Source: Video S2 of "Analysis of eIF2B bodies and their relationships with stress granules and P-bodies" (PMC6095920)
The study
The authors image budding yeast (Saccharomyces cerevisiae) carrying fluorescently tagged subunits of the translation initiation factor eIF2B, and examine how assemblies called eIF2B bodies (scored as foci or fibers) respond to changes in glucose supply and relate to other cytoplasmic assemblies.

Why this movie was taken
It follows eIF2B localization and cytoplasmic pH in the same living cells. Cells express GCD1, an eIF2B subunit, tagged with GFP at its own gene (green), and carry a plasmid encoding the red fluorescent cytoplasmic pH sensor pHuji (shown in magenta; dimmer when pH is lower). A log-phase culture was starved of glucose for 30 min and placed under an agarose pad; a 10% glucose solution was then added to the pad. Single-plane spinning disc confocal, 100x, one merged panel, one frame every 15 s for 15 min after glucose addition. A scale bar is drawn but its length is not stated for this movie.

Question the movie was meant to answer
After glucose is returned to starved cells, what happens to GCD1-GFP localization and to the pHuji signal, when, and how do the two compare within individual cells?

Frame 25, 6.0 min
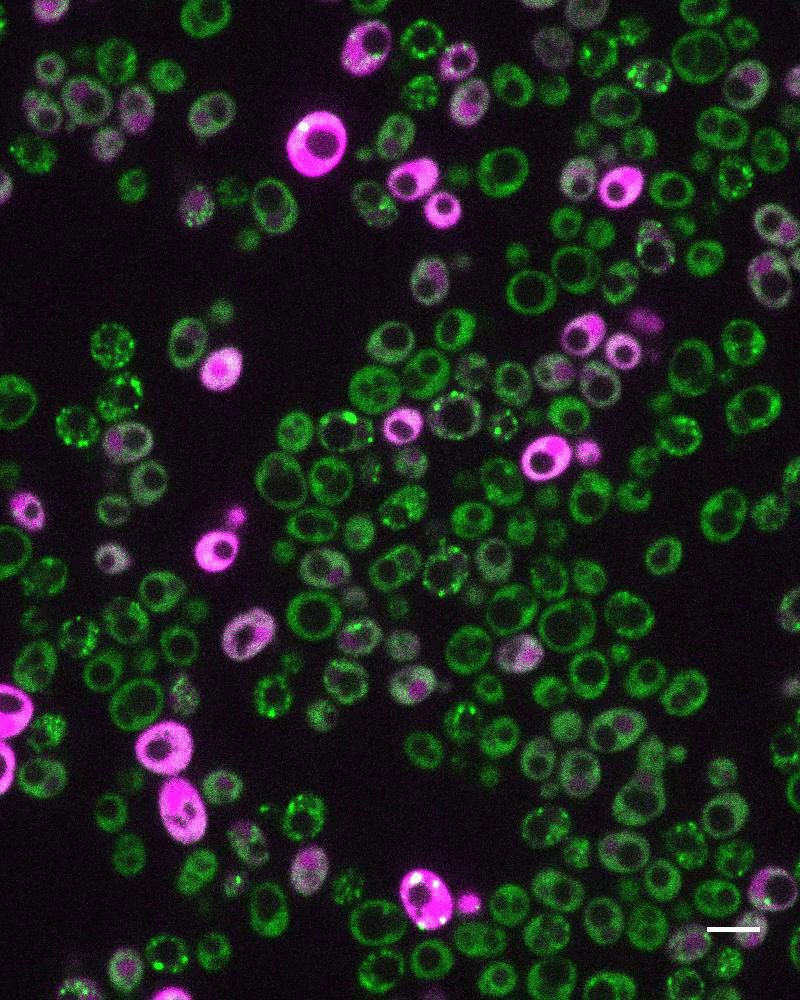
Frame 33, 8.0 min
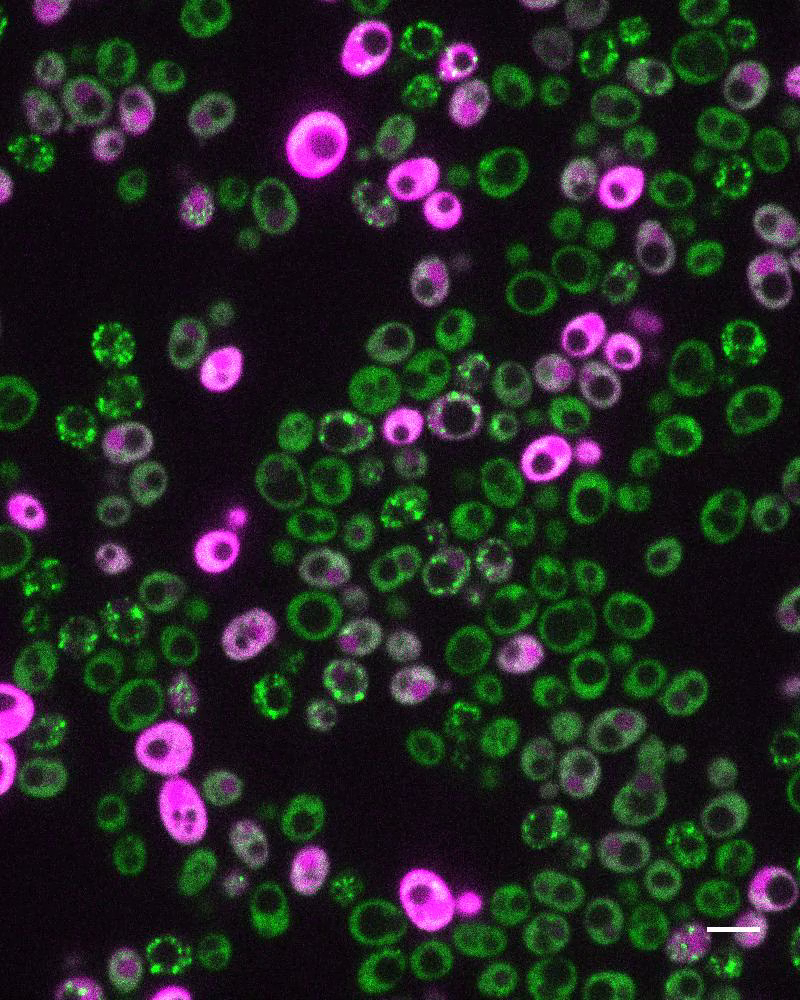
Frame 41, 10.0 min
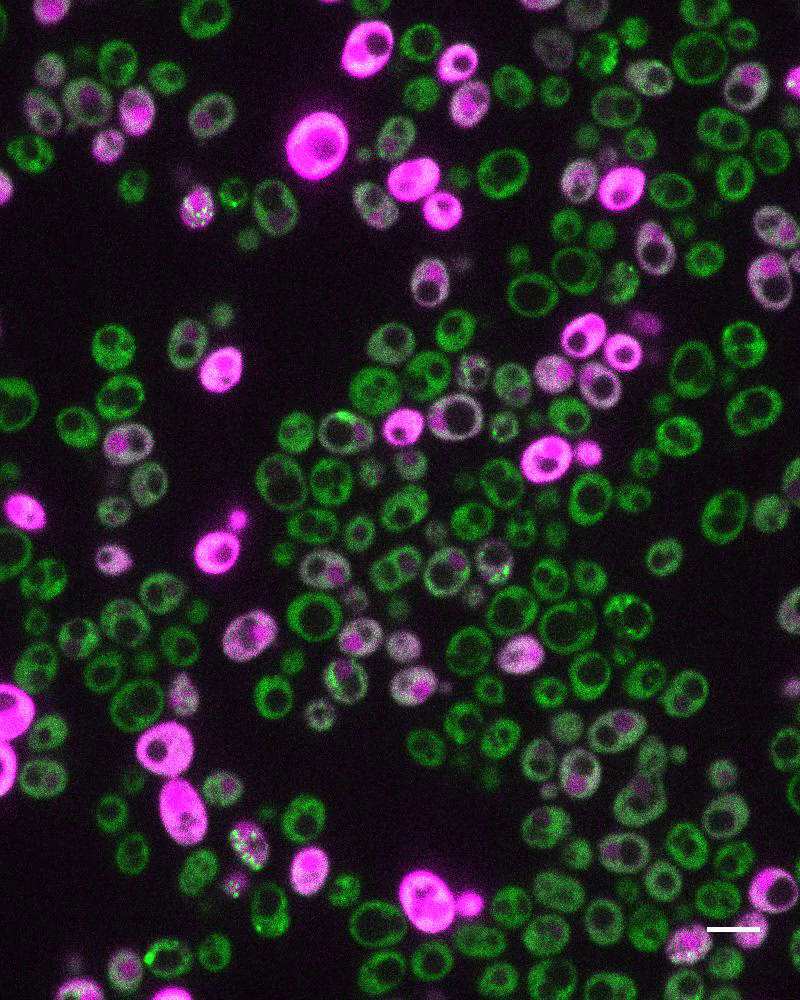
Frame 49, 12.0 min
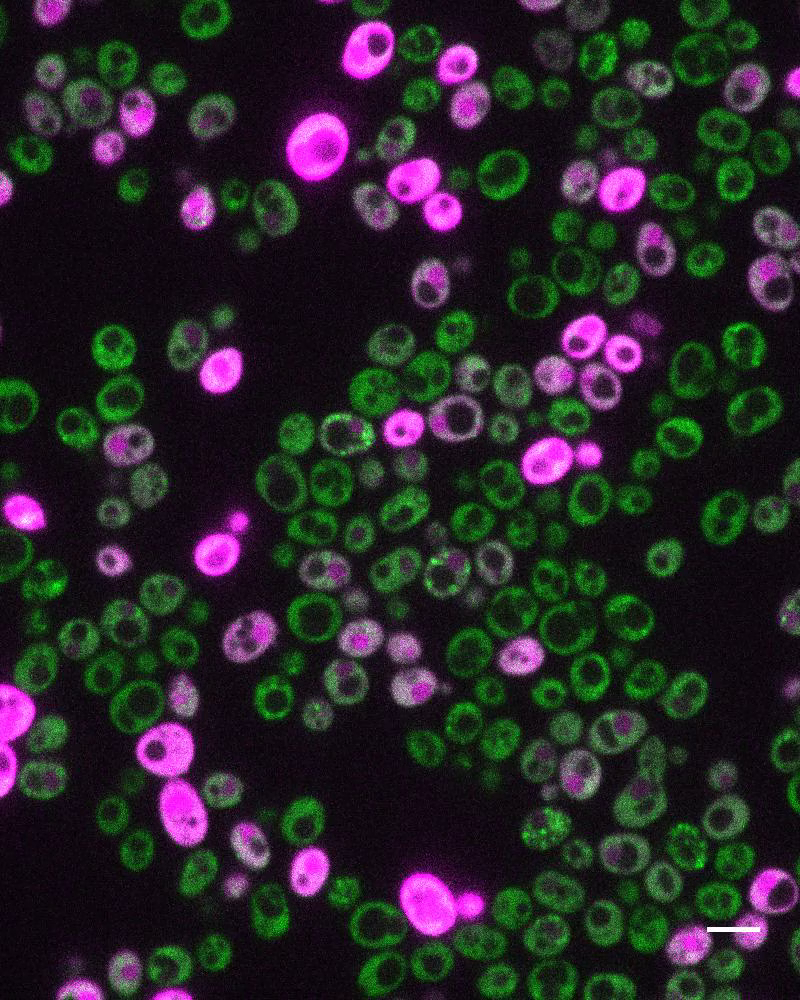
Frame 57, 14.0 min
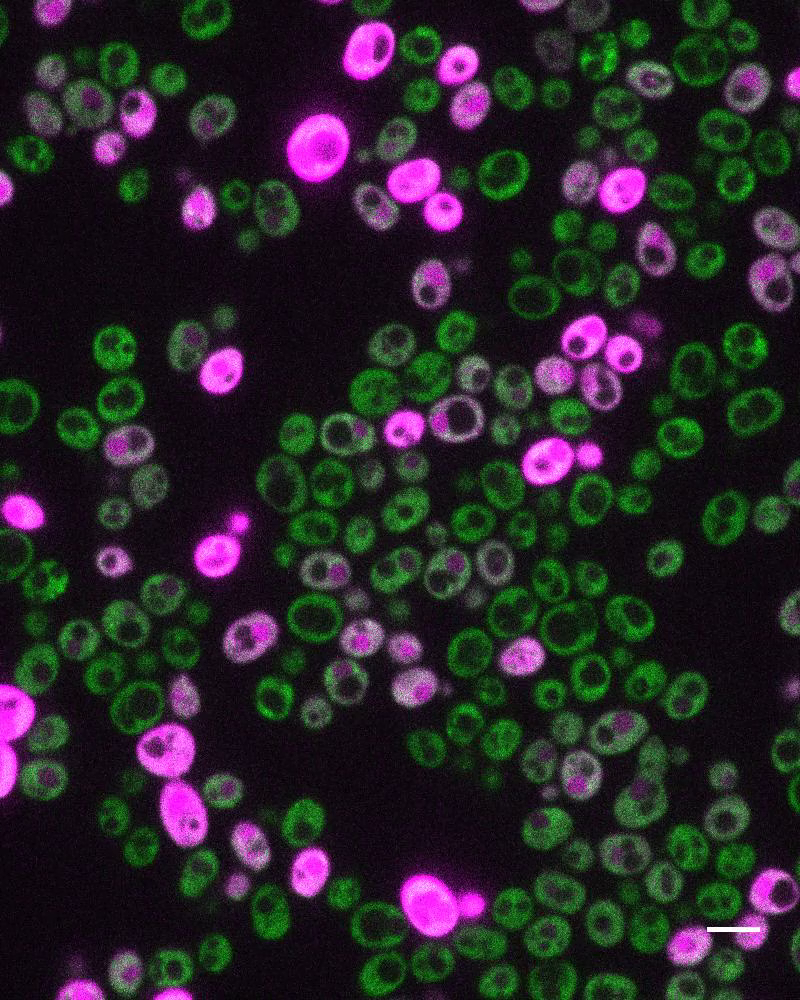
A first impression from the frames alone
Further rounds of assembly follow the first clearing after roughly 3 to 4 min, as if eIF2B state oscillates. Seen: several separated cells are focal at about 8 to 9 min, smooth near 10, and focal again near 11.5 to 12, while left-margin cells repeat at about 12.8 to 13.5. The repeats are mostly weaker and short. Inference: the similar gaps hint at a damped feedback between energy supply, translation restart and eIF2B assembly rather than random flicker. pHuji stays nearly level, so bulk pH is an unlikely driver. Known glycolytic oscillations in yeast are usually faster, so they are not an obvious match.

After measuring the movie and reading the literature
Dissolved eIF2B clusters briefly re-form after glucose returns
In one movie, 29 of 89 yeast cells that had clusters of the translation factor eIF2B went smooth after glucose was returned and then briefly clustered it again, and nearby cells did so at about the same time, but nothing shows a regular rhythm.

First, what fails or cannot be done. The oscillation reading is not supported: intervals match autocorrelated noise, and noise on a steady decline also reproduces the delay, so I withdraw my own idea of a three-minute timer. There are no z-stacks, replicate GCD1 movie, energy readout or light control, and Video S1 shows no late rounds (0 of 1).

What is seen holds. Of 89 focal cells, 29 lost their GCD1-GFP foci after glucose return and became focal again; stricter thresholds leave 9 to 27. Measurement noise alone gives 2.6, at most 7, in 100 runs. After 8.5 min, peaks occur in 28 of 89 focal but 2 of 113 never-focal cells. A gallery of all 29 shows smooth cytoplasm breaking into several foci or patches and smoothing again; three small or dim cells are doubtful.

Focus is an unlikely cause: never-focal neighbours change by 0.003 while returning cells change by 0.215, and there is no sharpness step. Redistribution in the plane is supported on average (mean GFP +1.5%, median -5.5%), but only 11 of 29 cells pass a strict test and mean GFP rises by more than 5% in nine. Single-plane imaging leaves that doubt open.

The unexpected part is spatial. Returning cells less than 120 px apart come back 0.63 min apart (21 pairs, 20 cells), versus 1.50 min when shuffled (p<0.0001). Beyond that the effect goes. Clearing times and delays are not shared. Independent flicker or independent clocks do not predict this; a short local disturbance reaching cells still near the assembly threshold would. That cause is inference. The test was post hoc, and weakens to p=0.10 once clearing time is regressed out. No plane-wave front was found (p=0.16).

Bulk pH does not visibly drive it: pHuji residual at return is -0.37 +/- 0.43% in 15 events. Faster or local pH changes are untested. Low-pHuji cells return too (15 of 37).

The paper gives one dissolution time per cell. I opened Figs 1, 3, S2 and S4; Fig. S2b has only uncommented scatter near 720 s. Nearest is a late population wave in proteasome condensates, which its authors suggest may be focal-plane movement. New is single-cell re-formation of GCD1 foci, and its sharing by neighbours. Flow-cell glucose, z-stacks and an ATP sensor would decide.

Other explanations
1) Autocorrelated random assembly near threshold: about 20%. For: reproduces counts, delays and intervals. Against: local synchrony. 2) Intrinsic damped oscillator: about 10%. For: weak autocorrelation bump near 5 min (z=1.9) and shared population humps near 2.75, 7.75, 12 min. Against: intervals equal noise; 23/29 have one further round; clearing times not shared though returns are. A coupled oscillator is not excluded. 3) Focus or out-of-plane motion: about 8%. For: single plane; mean GFP rises >5% in 9/29; strict redistribution in only 11/29. Against: never-focal neighbours flat, no step, many foci at once. 4) Bulk pH dip: about 5%; not seen in 15 events, but pH cycles of about 45 s are poorly sampled at 15 s and local pH is invisible. 5) Light stress: about 5%, untestable here; it would not obviously act on patches of neighbours. 6) pHuji bleed-through: <2%; 15 of 37 low-pHuji focal cells return, as do 14 of 52 high-pHuji ones.

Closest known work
Nearest: PMC11920827 Butcher 2025 (opened): after glucose return the percent of yeast with proteasome condensates shows a small wave at 11-15 min, in fixed populations, which the authors suggest may reflect condensates leaving and re-entering focus. Same setting and timing; different protein, no re-formation followed in single cells, no neighbour timing. PMC5654966 Dodd & Kralj 2017 (opened): glucose to starved yeast under agarose starts single-cell pH oscillations, about 45 s period, unsynchronised; about 416 s after H2O2. Not eIF2B; several times faster for glucose. PMC7358136 Nuske 2020 (passages): eIF2B assemblies dissolve in under 10 min on nutrient return; no re-formation in passages read. PMC7948505 (passages): eIF2B body counts; no refeeding time course found. PMC6095920 (source): one-way dissolution. New: single-cell re-formation of GCD1 foci after clearing, and its sharing by neighbours.

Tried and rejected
Periodicity: against. Cell-own 3 min timer, my earlier reading: withdrawn, since AR(1) surrogates reproduce it. Plane-wave front: linear fit of return time to position R2 0.15, p=0.16, not supported. Return residual after removing clearing time: neighbour effect only p=0.10, which weakens the synchrony result. pHuji half-rise tracks clearing and return only weakly (r=0.27, 0.41, n=15). Focus step: rejected. First segmentation merged cells and was replaced. Unconstrained shuffle p=0.0002 discarded because it allowed negative delays. Cannot be run here: z-stacks, replicate movie, ATP/glucose/translation readout, light-dose control, longer recording.

